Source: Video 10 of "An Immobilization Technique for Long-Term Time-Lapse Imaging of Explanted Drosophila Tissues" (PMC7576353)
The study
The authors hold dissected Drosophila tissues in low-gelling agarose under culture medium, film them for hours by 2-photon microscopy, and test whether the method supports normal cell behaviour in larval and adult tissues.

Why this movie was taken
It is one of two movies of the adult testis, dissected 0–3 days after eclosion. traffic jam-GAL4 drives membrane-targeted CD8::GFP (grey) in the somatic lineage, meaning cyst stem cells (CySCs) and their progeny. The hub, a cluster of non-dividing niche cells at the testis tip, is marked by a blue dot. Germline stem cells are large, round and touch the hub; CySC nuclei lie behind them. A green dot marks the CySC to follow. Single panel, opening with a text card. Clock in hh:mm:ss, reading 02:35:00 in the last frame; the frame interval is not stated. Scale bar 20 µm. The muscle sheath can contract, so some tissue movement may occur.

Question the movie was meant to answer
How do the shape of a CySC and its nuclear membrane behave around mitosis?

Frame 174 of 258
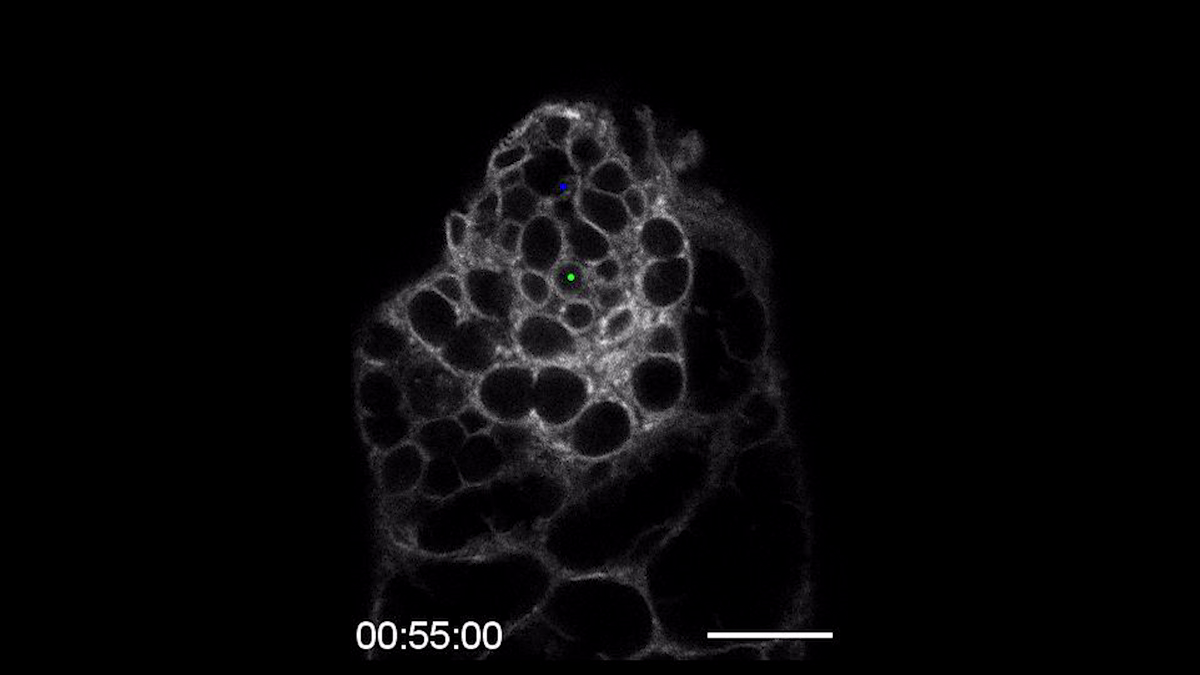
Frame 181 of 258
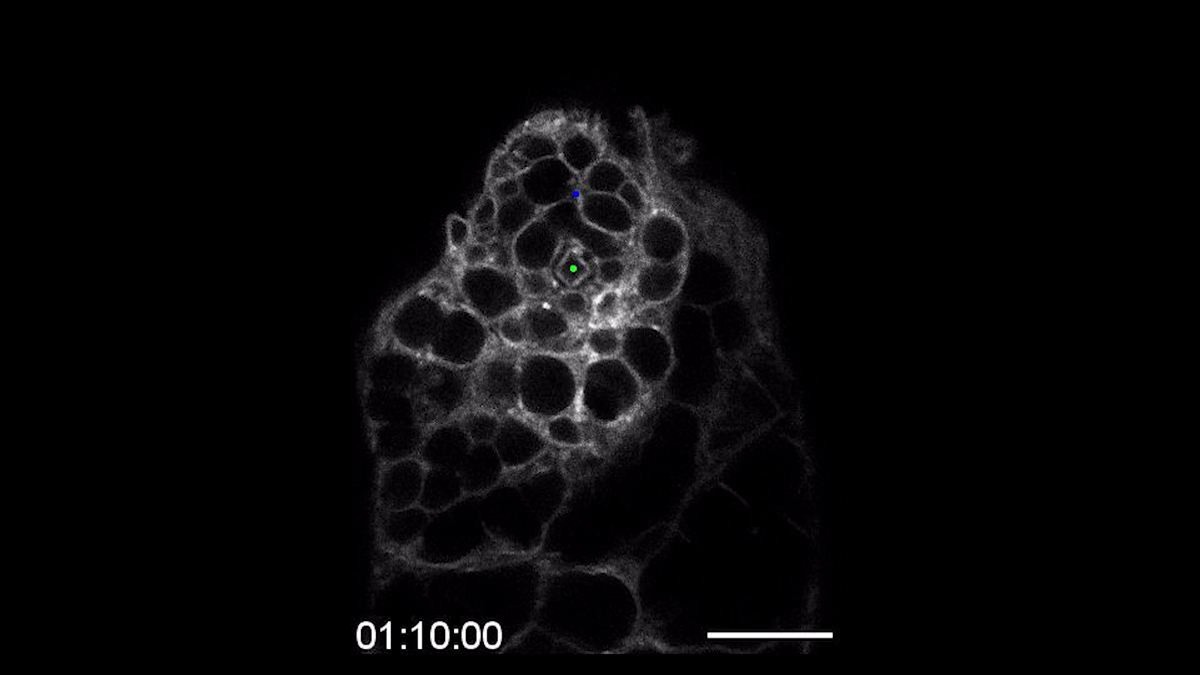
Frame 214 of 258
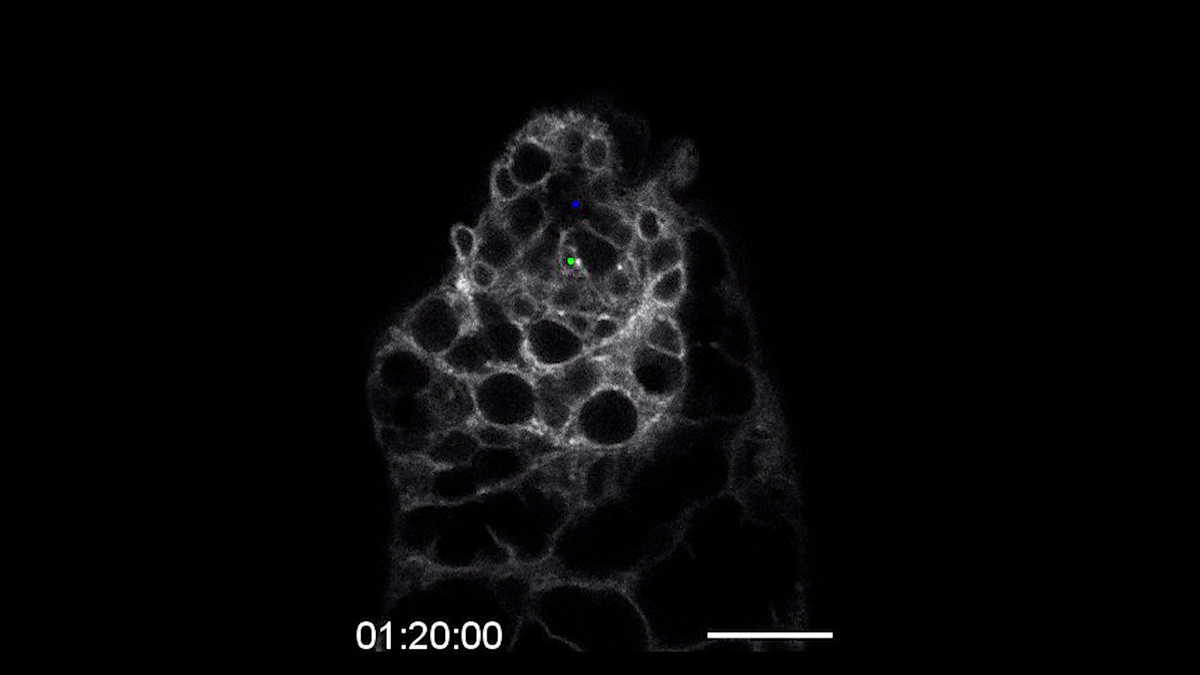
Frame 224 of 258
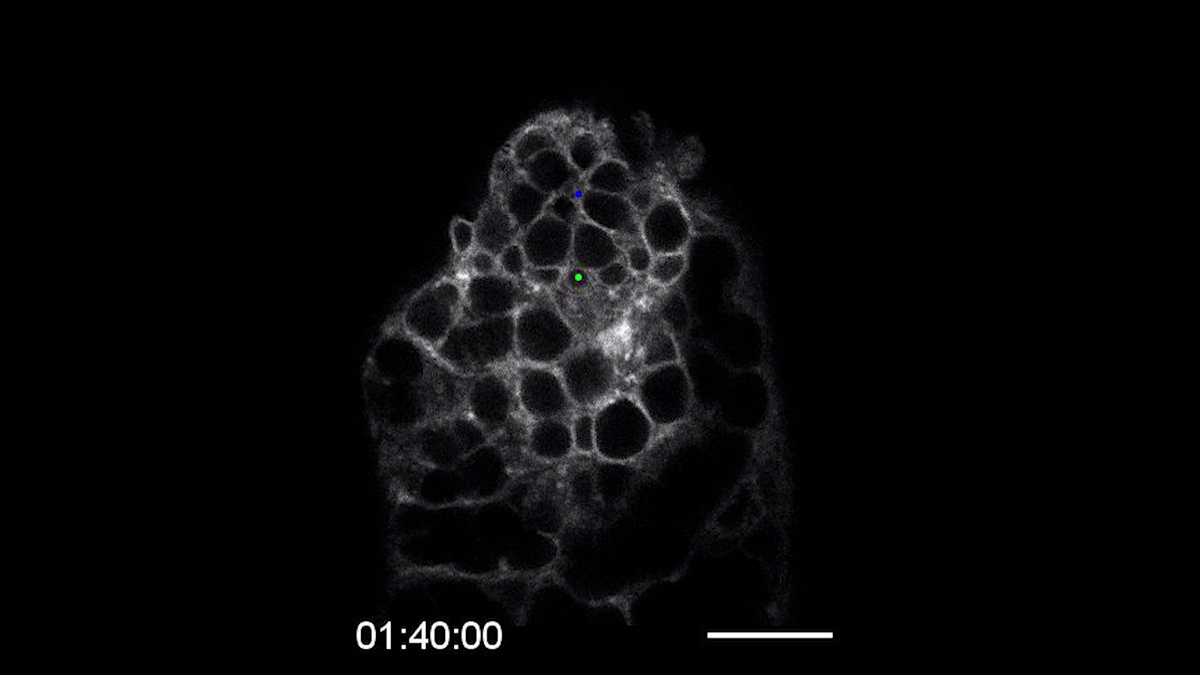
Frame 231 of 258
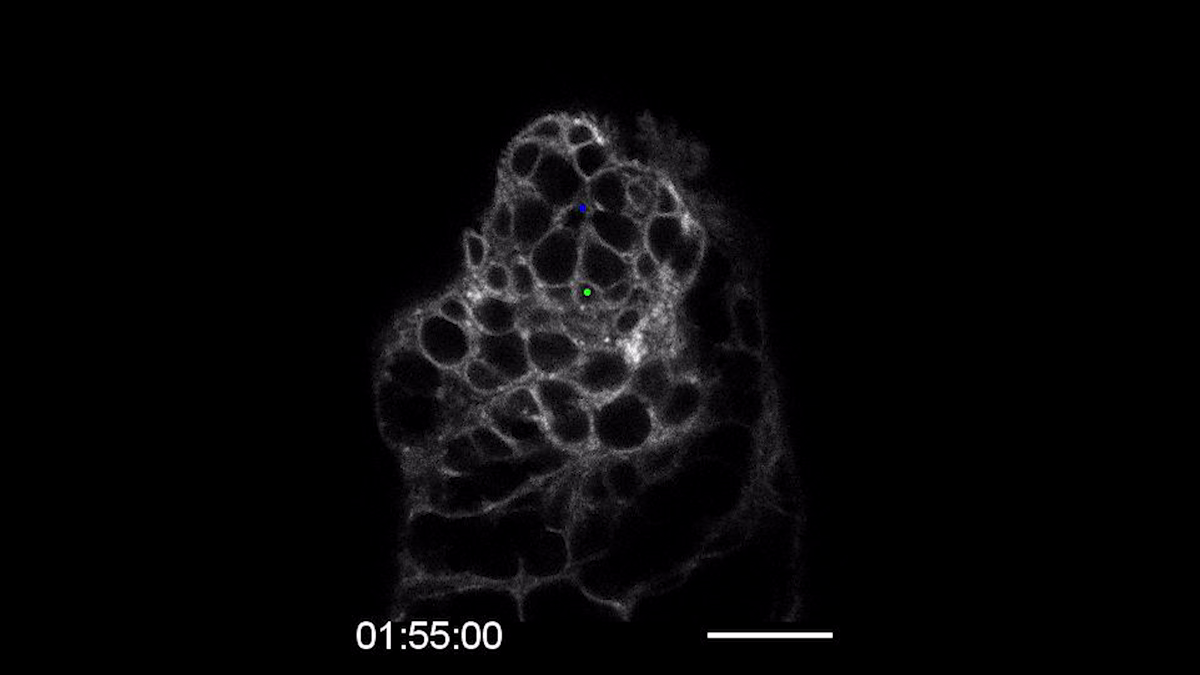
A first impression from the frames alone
The CySC moves toward the hub and into the germ-cell tier only during mitosis, then returns. In the sheets I estimate the marker-to-hub distance at about 14.5 µm at 55 min, 12 µm at 65-70, 9 µm at 80 and 13 µm at 95. The shown time points outside mitosis give about 12.4-15.6 µm, so the mitotic values are the lowest. My notes put this down to tissue shift. Position relative to neighbours suggests something more local: the nucleus lies behind the inner ends of the hub-side germ cells at 55 min, between them at 65-70, alongside one at 80, and behind them again at 95. Earlier work reports that CySC spindles reposition near the hub in anaphase. Here the whole cell body may travel hubward, perhaps pulled by its niche extension or squeezed by rounding. A change of section plane through tapered germ cells remains a serious alternative.

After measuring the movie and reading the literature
Dividing cyst stem cell moves toward the hub
In both filmed divisions (2 of 2), a support stem cell of the fly testis comes a few micrometres closer to the niche and level with the neighbouring germ cells as it divides, which the source paper already reports; whether it really goes back afterwards cannot be told.

Three limits come first. There is no z-stack, so 3D movement cannot be tested; only two divisions are filmed; and the claimed return is untested in this movie, because its caption says the division is out of plane and only one daughter stays visible.

In the fly testis, cyst stem cells (CySCs) keep their nuclei behind the germline stem cells and reach the hub by a thin extension. In Movie 10 the marked CySC lies 15.1 ± 1.6 µm from the hub mark before mitosis, 11.5-11.9 µm at 65-70 min, 8.9-9.2 µm at 75-80 min and 13.8 µm at 85 min. Only the 75-80 min values are unique, since the dot also falls to 10.5-11.1 µm at 140-145 min without a visible division. 'Only during mitosis' is therefore too strong.

Neighbours help. The nucleus rises from 4.7-5.9 µm below the flanking germ cells to 1.3 µm at 75 min, while one non-dividing somatic neighbour changes by about 2 µm. The 65-70 min depth, 3.6 µm, is no different from that at 90 min. By eye, the diamond-shaped nucleus is wedged between germ cells at 70-75 min.

Movie 9 repeats the approach: about 14.4 µm falls to 11-12 µm at 25-35 min, before the daughters separate, and depth below the adjacent germ cell falls from about 6 to 2-4 µm. Two non-dividing somatic nuclei also come closer by about 1.1 µm, so roughly 2 µm is specific to the dividing cell. In image coordinates, the hub and germ cell shift more than the CySC does. So relative approach is seen in 2 of 2 divisions, but which structure moves is not settled. Pulling and squeezing are both untested.

The full return is not repeated (0 of 1). In Movie 9 the hub-near daughter stays at about 10 µm and the far one at about 15 µm. In Movie 10 the dot may simply follow one daughter.

The source paper already reports the approach: CySC nuclei 'moved closer to the hub and rounded up', shown in Figure 5B. The supplement holds only the protocol. A similar movement with rounding is known for wing-disc nuclei (PMC7342018). Cheng et al. 2011, on CySC anaphase spindles, could not be opened.

Verdict: the approach is probably genuine and already published. What remains is a small measurement, and a hint from one division that the daughters end up at different distances.

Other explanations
1. Change of section plane as the main cause (about 15%). For: at 75-80 min the hub looks larger and left-hand cells blur; consecutive frames correlate only at 0.50-0.75, with 0.60 at 70-75 min, and 60 versus 85 min at 0.56. Against: neighbours fall less; it repeats in Movie 9.
2. Tissue contraction bringing hub and neighbours toward the cell. Contributes: about 1 µm in Movie 9 and up to 2 µm in Movie 10 by the somatic controls. As the whole cause about 7%, because the dividing cell changes more than the controls in both movies.
3. Hub-mark placement. Adds several µm of noise (19.6 µm at 20 min). As the main cause unlikely (under 5%), since the germ-cell depth does not use it.
4. Genuine return of the whole pair (about 30%). Against: 0 of 1 in Movie 9.
5. Pulling by the extension versus squeezing by rounding: untested, not separable here.

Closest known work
PMC7576353 (source, opened): the same finding; lacks measurements and says nothing of a return.
PMC7342018 (passages opened): in wing-disc pseudostratified epithelium the mitotic nucleus moves apically shortly before metaphase, coincident with rounding and dependent on Rok and Diaphanous. Same in kind; different tissue, and the destination is a surface and not a niche.
PMC3035088 (Cheng et al. 2011, CySC anaphase spindle repositioning): not openable; only its title seen in a reference list, so overlap is unknown.
PMC8699969 and PMC11190578 (searched passages opened): CySC differentiation and GSC abscission; nothing on this movement in what was returned.
Left as new: only numbers with a few non-dividing controls, and the possibly unequal daughter positions afterwards (1 division).

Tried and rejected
A first scale of 7.2 px/µm was wrong; the bar gives 6.25. Frame correlation did not exclude z change: 75 min is among the lower values. Watershed failed for the left somatic nucleus at 75-80 min and the left germ cell at 80 min in Movie 10; the left somatic nucleus in Movie 9 was not followed after 30 min. The 45 min right-hand seed is a different nucleus and was dropped. My earlier wording that 65-70 min already stands apart is withdrawn. Nine searches returned no paper, judged by title and opening, that describes hubward CySC movement.

